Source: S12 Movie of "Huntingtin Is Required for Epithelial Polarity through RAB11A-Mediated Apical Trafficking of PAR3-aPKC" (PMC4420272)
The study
The authors test what HTT and the trafficking GTPase RAB11A do in epithelial polarity and lumen formation, using mouse mammary gland and 3-D cultures. MDCK (canine kidney) cells grown in Matrigel form cysts, normally a single layer of cells around a central lumen; the apical side faces the lumen.

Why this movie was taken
It is one of a set comparing RAB11A variants in control and HTT-depleted cysts. Here a control cyst (HTT not depleted), in 4-day culture, was transfected with GFP-tagged RAB11A Q70L, a constitutively active form, and given FM4-64, a lipophilic dye that labels membranes and endocytic vesicles, for 30 min before imaging. One greyscale panel, apparently the FM4-64 signal, although no channel label is given. Each frame is a maximum intensity projection of 50 spinning-disk confocal planes. Stacks were reportedly taken every 5 min for 2 h, but the file has only 4 frames, so their spacing is uncertain. No clock or scale bar.

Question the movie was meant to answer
Where in the cyst is FM4-64 signal found over time when constitutively active RAB11A is expressed, and does its distribution or brightness change?

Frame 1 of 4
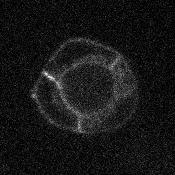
This control cyst is a small polarized epithelium: a single layer of MDCK cells encloses one lumen, with basal membranes facing the Matrigel, lateral membranes joining neighbours and apical membranes lining the cavity. In such cysts, tight junctions normally restrict passage between cells, so FM4-64 added outside should reach basolateral membrane first, then enter by endocytosis. In MDCK cells, internalized membrane can pass through subapical RAB11-positive recycling endosomes to the apical surface [PMC4873671], and the Q70L form, held mostly GTP-bound, is expected to keep that route switched on. The movie asks where the dyed membrane goes when RAB11A is always active.

The cyst already has an open, dark lumen and a largely single-layered wall. After 30 min of dye, FM4-64 marks the basal outline, a few lateral contacts and the apical border, which is already about 1.5 times as bright as the basal line where both are clear. Dyed membrane has therefore reached the lumen side before this first frame. That fits delivery through the cells, but leakage between them cannot be excluded. One lateral contact is brightest, about three times the basal line, perhaps because two apposed membranes are seen edge-on, and its signal continues along the lumen-facing side of the neighbouring cell. Hazy signal inside some cells, strongest on the side opposite the bright contact, is probably endocytic vesicles too small to resolve, though the projection could also overlay tilted membrane there. GFP-RAB11A is not shown, so which cells express it is unknown.

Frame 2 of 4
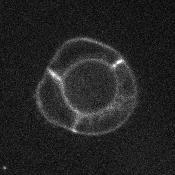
The cyst now shows FM4-64 more clearly along both faces of its epithelium, with no further shift toward the apical side. The apical membrane forms a nearly continuous ring around the lumen, and the basal outline is sharper too. The basal line gained about a third in brightness and the apical line somewhat less, so the apical membrane remains only modestly brighter, about 1.3 times. This fits dye still inserting from outside while some is carried to the lumen side. The gain at both surfaces could also reflect better signal-to-noise or a focus change, so it does not by itself show faster apical delivery.

A second lateral contact, faint before, is now among the brightest structures, perhaps because more dye has entered the paired membranes or because they now lie more edge-on. The lumen stays dark and similar in size, with a rounder outline; FM4-64 barely fluoresces in water, so darkness does not exclude leakage.

Much of the haze I attributed to vesicles has given way to separate apical and basal lines, making tilted or poorly resolved membrane likelier; some remains in one part of the wall.

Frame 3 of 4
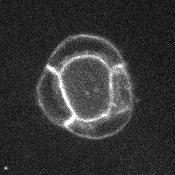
The cells now concentrate FM4-64 on the apical membrane: the lumen-facing ring has brightened more than twofold all round, while the basal outline gained only about a third. The apical line is now about 2.2 times the basal one, against about 1.3 before. A uniform rise in signal would leave that ratio unchanged, so dyed membrane has probably shifted toward the lumen side. Recycling of endocytosed basolateral membrane to the apical surface would do this, and active RAB11A would be expected to favour it. Faint haze just beneath the apical membrane of two opposite cells may be subapical endosomes, though tilted membrane would look similar. Leakage past the junctions could also stain the apical side. The lumen interior has more than doubled in brightness too, in step with the apical ring, as blurred or projected apical membrane would produce, so it does not settle the question.

The lateral contact that was dim is now among the brightest, while the second contact, crisp before, has spread into haze. A fourth contact has emerged where haze remained, supporting tilted membrane there and outlining four cells. The lumen has become elongated and flatter-sided, with a long axis about 1.3 times the short one, probably through changing cell tension or fluid pressure, or a shifted view.

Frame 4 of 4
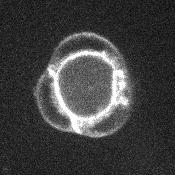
The cells now hold FM4-64 in a broad band at and just beneath their apical membranes, while the basal outline gains only slightly. The apical ring is brighter and broader all round, but much of it is saturated, so the further gain at the membrane cannot be sized. The cytoplasm just beneath it, mostly below saturation, has gained about half again. This fits continuing endocytosis, with dyed membrane collecting in subapical recycling endosomes and reaching the surface, as active RAB11A should promote. Saturation and blur probably exaggerate the width. Dye that leaked into the lumen could also insert apically and be endocytosed from there, so signal inside the cells does not rule leakage out. Companion cysts without Q70L, both untransfected and expressing wild-type RAB11A, also build up an apical ring, so this gain is not specific to Q70L.

The cell opposite the first bright contact now holds bright clumps between its two strongly labelled lateral contacts. They could be clustered endosomes or folded and tilted lateral membrane.

The lumen is rounder again, so its elongation was no lasting trend. Its cross-section is about 16% larger than in frame 3 while the cyst outline is nearly unchanged, so the wall looks thinner. Fluid entering the lumen could do this, as could a shifted view. The shallow notch in the basal outline at the first bright contact has been there since the start and is not a new bulge.

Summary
This cyst is a closed epithelium, with about four cells seen around one lumen. FM4-64 should insert first into membrane facing the medium and be endocytosed. RAB11-positive subapical recycling endosomes can then carry dyed membrane to the apical surface [PMC4873671], a route Q70L is expected to keep active. In frame 1, after 30 min in dye, the cells show weak label on basal, lateral and apical membranes, with the apical line already about 1.5 times the basal one. By frame 2 both faces are clearer and the ratio is about 1.3. By frame 3 it is about 2.2, because the apical line more than doubled while the basal line gained about a third; a fourth lateral contact is visible. By frame 4 dye fills a broad band at and beneath the apical membrane, plus the lateral contacts, and saturation makes the measured ratio, still about 2.2, a minimum. The single lumen persists, elongating in frame 3 and larger in cross-section in frame 4. If the four frames evenly span the reported 2 h, they fall at about 0, 40, 80 and 120 min, but this is unconfirmed. Basal signal roughly doubles over the movie, which suggests that dye was still available if imaging settings were constant.

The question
FM4-64 is found at all cell surfaces from the start, with a modest apical bias, and from frame 3 mainly at the apical membrane, the adjoining cytoplasm and the lateral contacts. Its distribution and brightness both change. The movie answers where the dye goes clearly, but only partly shows how it gets there. Transcytosis through RAB11A endosomes fits, yet junctional leakage followed by apical uptake could contribute, and blur mixes vesicles with tilted membrane. The dark lumen and crisp outlines look more like an optical section than a full projection, so focus shifts may matter. The apical gain is not specific to Q70L: companion control cysts and a wild-type RAB11A cyst also end with a labelled apical ring. A control cyst expressing dominant-negative RAB11A (S22N) has several lumens and keeps most dye at lateral contacts, with fainter lumen-facing lines, so RAB11A activity probably matters. An HTT-depleted Q70L cyst forms a strong apical ring. With one cyst each, unknown display scaling and no GFP shown here, an extra effect of Q70L in control cells is not established.

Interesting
1. The lateral contacts are far brighter than the basal membrane from the start, up to three times in frames 1 and 2, and this ratio does not rise as the dye accumulates. That exceeds the twofold expected from two apposed membranes, but only at the brightest contacts, and companion cysts show bright contacts early too. Edge-on depth, greater lateral membrane area or nearby endosomes could explain it. Confidence is high that the excess is early, low on its cause. Unsaturated single planes with a lateral marker, plus photobleaching of one contact, would test this.

2. One cell holds bright clumps in frame 4 that its neighbours largely lack. The wild-type RAB11A cyst also has a cell wall with bright clumps, so Q70L is not needed for them. The cell may hold more endosomes, clear them more slowly, or show folded lateral membrane. Confidence is moderate that the cells differ, low on the cause. Per-cell GFP intensity and FM4-64 colocalization with RAB11A would test it.

3. The lumen, flattened in frame 3, is round and about 16% larger in cross-section in frame 4, although the cyst outline hardly changes. Luminal fluid or relaxed cell tension could thin the wall, as could light or dye stress or a shifted view. Confidence is low. Full 3-D volumes, undyed controls and myosin inhibition would separate these.

